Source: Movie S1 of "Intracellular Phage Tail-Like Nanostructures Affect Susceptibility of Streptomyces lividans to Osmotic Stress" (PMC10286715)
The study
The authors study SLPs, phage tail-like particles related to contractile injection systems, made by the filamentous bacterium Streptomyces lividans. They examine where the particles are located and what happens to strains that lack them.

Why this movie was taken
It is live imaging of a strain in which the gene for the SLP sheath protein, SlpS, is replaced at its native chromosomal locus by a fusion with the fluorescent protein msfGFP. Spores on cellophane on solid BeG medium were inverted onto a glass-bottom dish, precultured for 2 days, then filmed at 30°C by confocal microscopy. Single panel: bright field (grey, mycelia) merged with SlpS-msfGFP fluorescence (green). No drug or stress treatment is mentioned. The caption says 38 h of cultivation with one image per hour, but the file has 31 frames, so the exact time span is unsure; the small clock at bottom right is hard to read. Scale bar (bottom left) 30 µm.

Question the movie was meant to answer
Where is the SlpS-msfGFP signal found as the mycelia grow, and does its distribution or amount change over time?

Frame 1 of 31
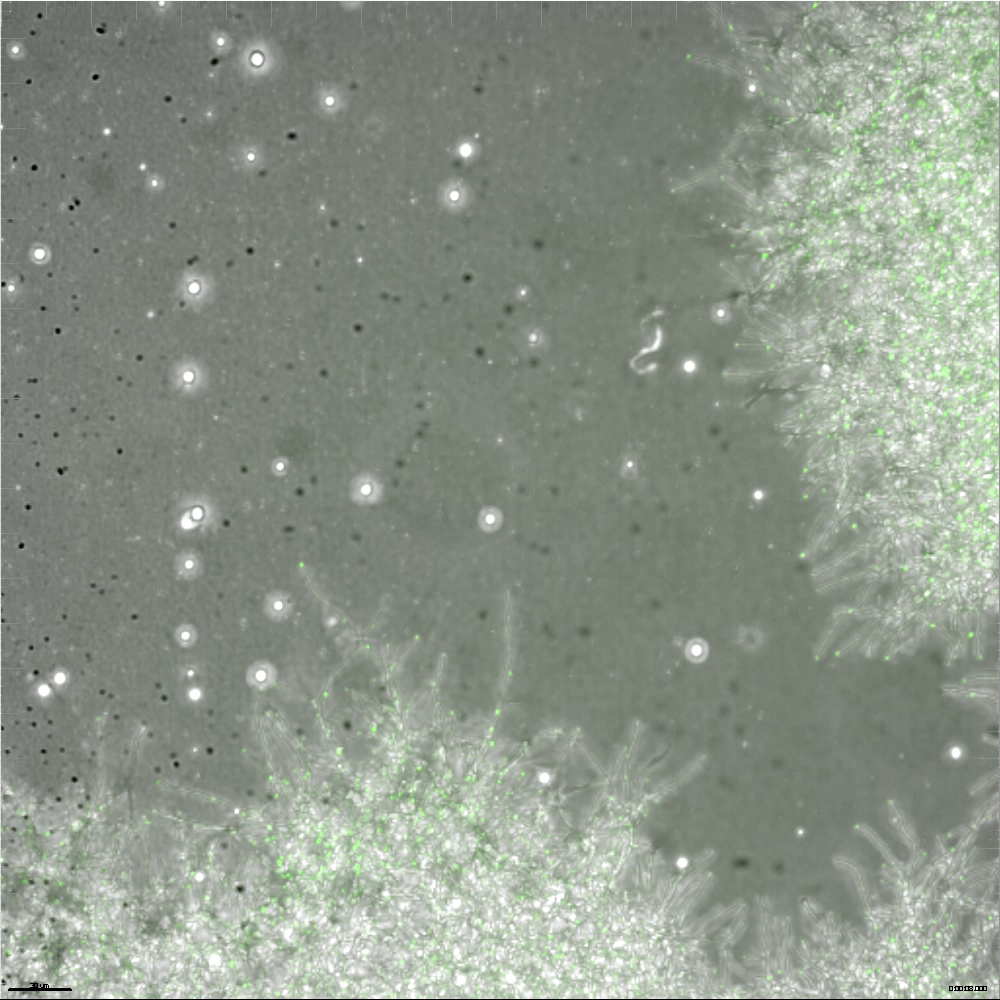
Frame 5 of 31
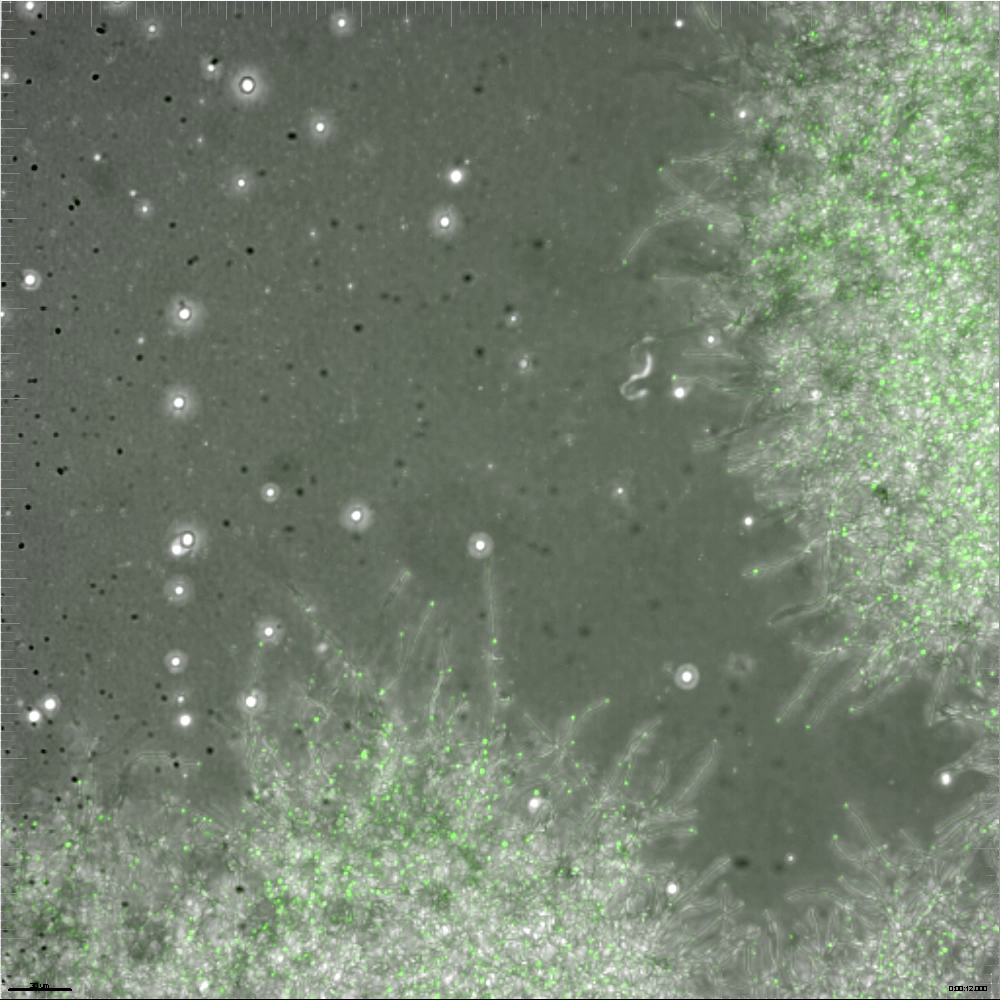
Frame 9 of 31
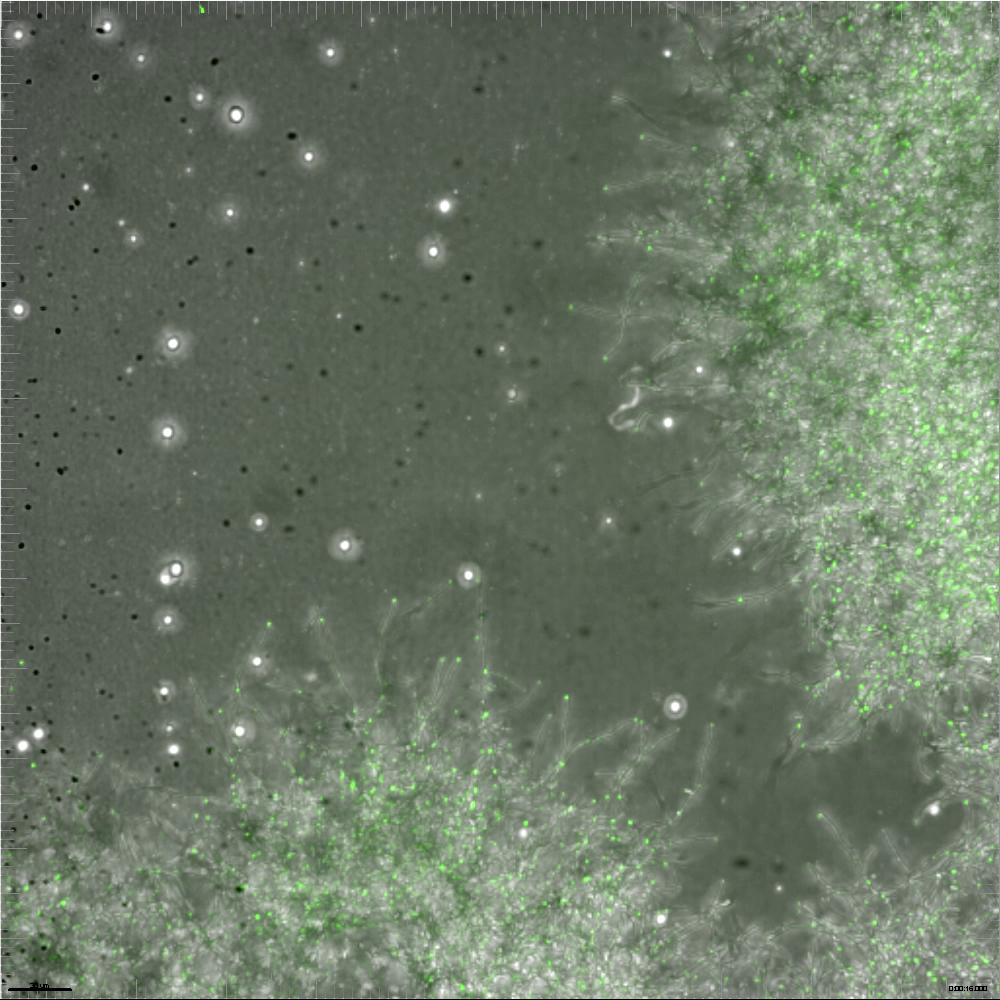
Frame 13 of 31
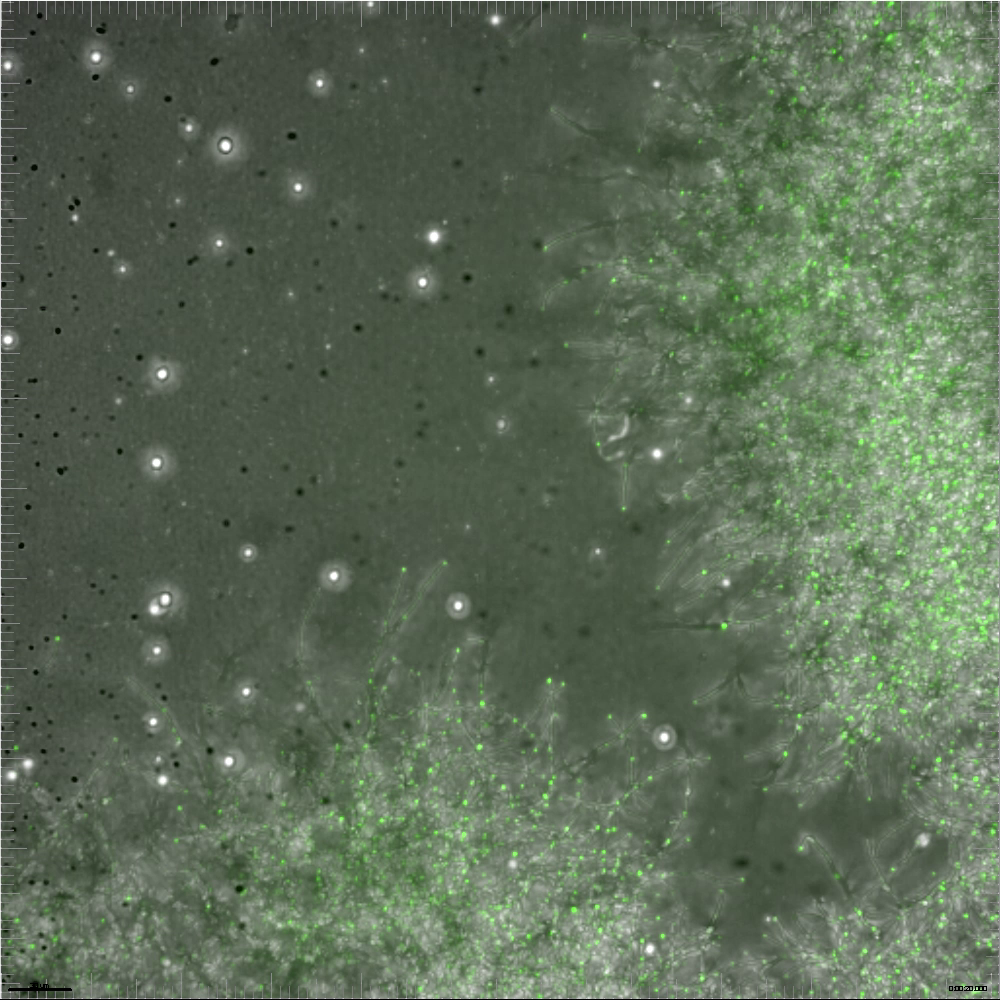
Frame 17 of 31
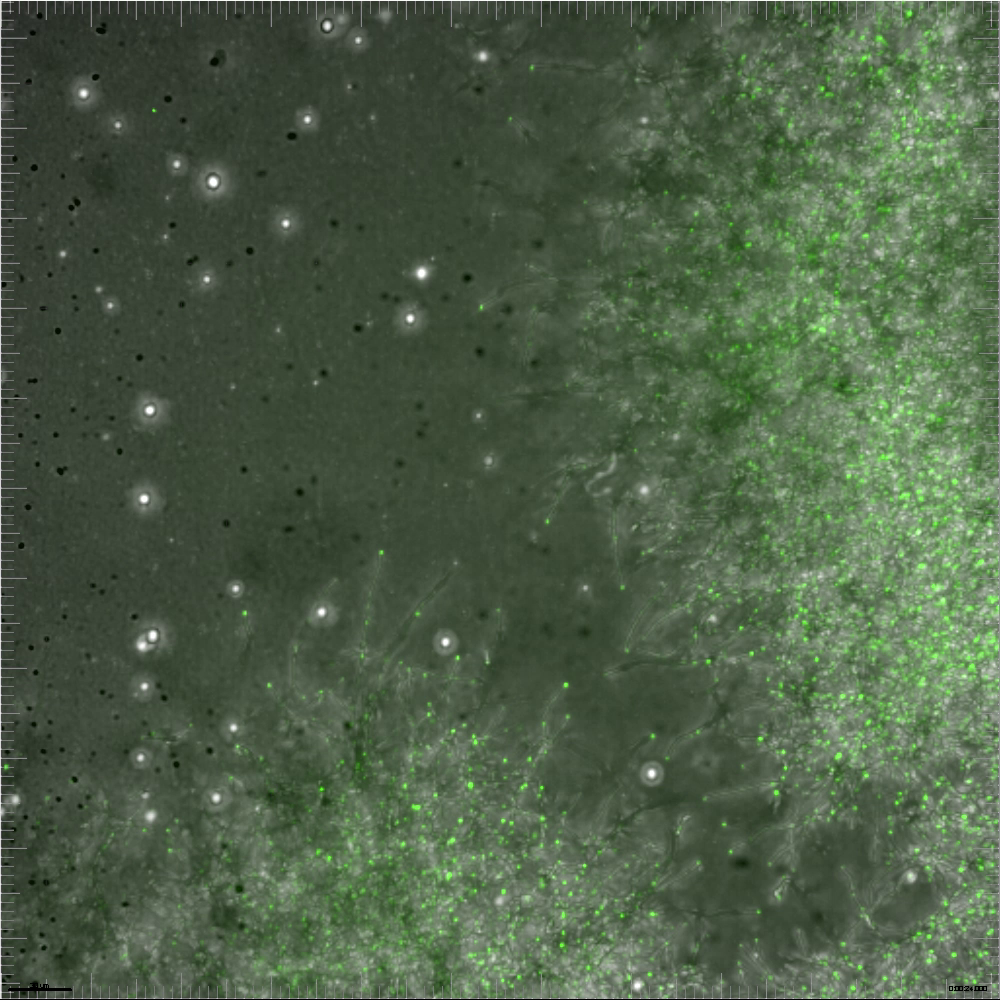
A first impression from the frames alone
SlpS foci travel with extending tips over many hours. Seen: many marginal hyphae keep one compact SlpS focus at or just behind the apex while the tip advances at roughly 4-7 µm/h. The focus also follows a tip that hooks back on itself. Known: Streptomyces inserts new wall at the tip, so anything fixed to old lateral wall would be left behind. Inference: SlpS assemblies are held by, swept with, or repeatedly rebuilt beside the apical growth machinery. This polar behaviour is not predicted by the background and would place the particles in the compartment that first meets new territory.

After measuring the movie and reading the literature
Phage-tail-like clusters ride along with growing bacterial tips
In a thread-forming soil bacterium, bright clusters of a phage-tail-like protein sit at many growing tips and in the clearest cases move forward with them for hours, though what holds them there was not tested.

What was not tested comes first. This movie has no tip-machinery, membrane or DNA marker and one frame per hour, so it cannot say what holds a focus at a tip or whether its material turns over. The two other movies have no fluorescence.

Streptomyces hyphae grow at their ends, so material fixed to old wall is left behind. The first reader saw SlpS-msfGFP foci keeping up with the tips. After removing a stage drift of about 8 px per frame, that holds. Of 59 hyphal ends, 34 carried a focus within 6 px, against 12.9 expected and never more than 25 in shuffles. The excess was significant in five of six frames, not in frame 2, and some hyphae recur between frames. I had already seen the merged images and foci bleed into the bright field, so marking was not blind; with foci masked, 33 of 34 ends still look like real ends. The 25 empty ends limit the claim to many, not all, tips.

Tip foci advanced by a median of 11 px/h, about 5 µm/h if the scale bar is right. Of 13 foci chosen for tracking, 7 linked for 5 h or more and 4 for 7 h or more; the rest broke sooner, two at once. Across the field, 65% of foci were still in place an hour later, against 6% by chance. Brightness changed less within a tip than between tips, but two of eight tips dimmed and two fixed foci brightened, so I claim no tip-specific accumulation. The hook-back was not found.

Retention is the simplest reading, but rebuilding is not excluded. The paper already shows tip foci (Fig 1D) and tip overlap with DivIVA and new wall (Fig 3). Fig 5F, opened on checking, shows SlpS and ribosomal protein S6 sharing foci, including one at or near an end; 95.9% of S6 foci overlap SlpS. DivIVA and Scy were missing from the pulldown. Wall machinery, ribosome assemblies, and passive trapping ahead of the chromosome anchored 1.4 µm behind the tip all remain open.

The nearest outside paper, PMC10066040, calls its S. coelicolor particles largely static or with short-range movements. DivIVA foci themselves ride tips. What is left as new is the hours-long motion of SlpS foci, the moving form of a reported tip localisation and of modest interest. Imaging every minute with DivIVA and DNA markers, bleaching single tip foci, in normal and parA-deficient hyphae, would decide.

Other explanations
1. Chance, or a new focus entering the focal plane each hour: excluded as a general account by 34 of 59 against a shuffle maximum of 25, though frame 2 alone is not significant. Under 5%.
2. Repeated disassembly and rebuilding at the tip: not excluded by hourly frames. For it: brightness fell in 2 of 8 tips. Against: brightness differs less within a tip than between tips, which rebuilding to a tip-specific size could also give. About 25%.
3. Stage drift: excluded; beads and most foci stay still after registration.
4. Marking bias from bleed into red: reduced, not removed; 33 of 34 focus-bearing ends are real bright-field ends with foci masked.
5. Autofluorescence or optics: unlikely; cytoplasmic green is about 3 units over background and an example focus about 90. The control, Fig S2, could not be viewed.
6. Fusion-tag clustering carried passively: not excluded, about 20%, compatible with (c). SlpS-mScarletI also forms tip foci (Fig 3), which does not rule it out.

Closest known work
PMC10286715 (source, opened): same fusion, with tip foci and overlap with DivIVA, Scy, Van-Fl and S6 in stills. Left as new: motion over hours.
PMC10066040 (nearest outside paper; opened, passages read): YPet-sheath particles in growing S. coelicolor imaged every 5 min; scattered foci, stable, largely static or with short-range movement. Same: stable cytoplasmic foci. Differs: no tip travel in the passages; its video was not viewed and may show it.
PMC3297577 (passages read): a DivIVA focus is always at extending tips and sheds foci that stay fixed; same pattern, different protein.
PMC5157956 (passages read): first oriC follows the tip at 1.4 µm, with a DNA-free tip region.
PMC8505568 (passages read): SlpS-msfGFP at colony scale, uniform.
PMC12237407 (passages read): CisA at the hyphal periphery; no tip particle tracking found.
PMC10020575, PMC11126660 (searched inside): nothing on tip foci found.
PMC5966378, PMC4123723 (abstracts only): nucleoid occlusion places complexes or aggregates at poles.

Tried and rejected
Automatic linking failed at once for 2 of 13 seeds and broke within 4 h for 4 more, in crowded areas; in a check several early tracks collapsed onto one start point and were dropped. The by-eye r3 track snapped to wrong foci in places and is not used for speed or turning. Brightening as evidence of tip-specific accumulation was rejected: 2 of 8 tips dimmed and two lateral foci brightened. The pooled Spearman of 0.87 mixes differences between tips, so the within- against between-tip comparison is used instead. A per-frame global brightness check failed on a missing value, so display or exposure changes are not corrected. Frames after about 23 are too crowded for reliable tip calls.

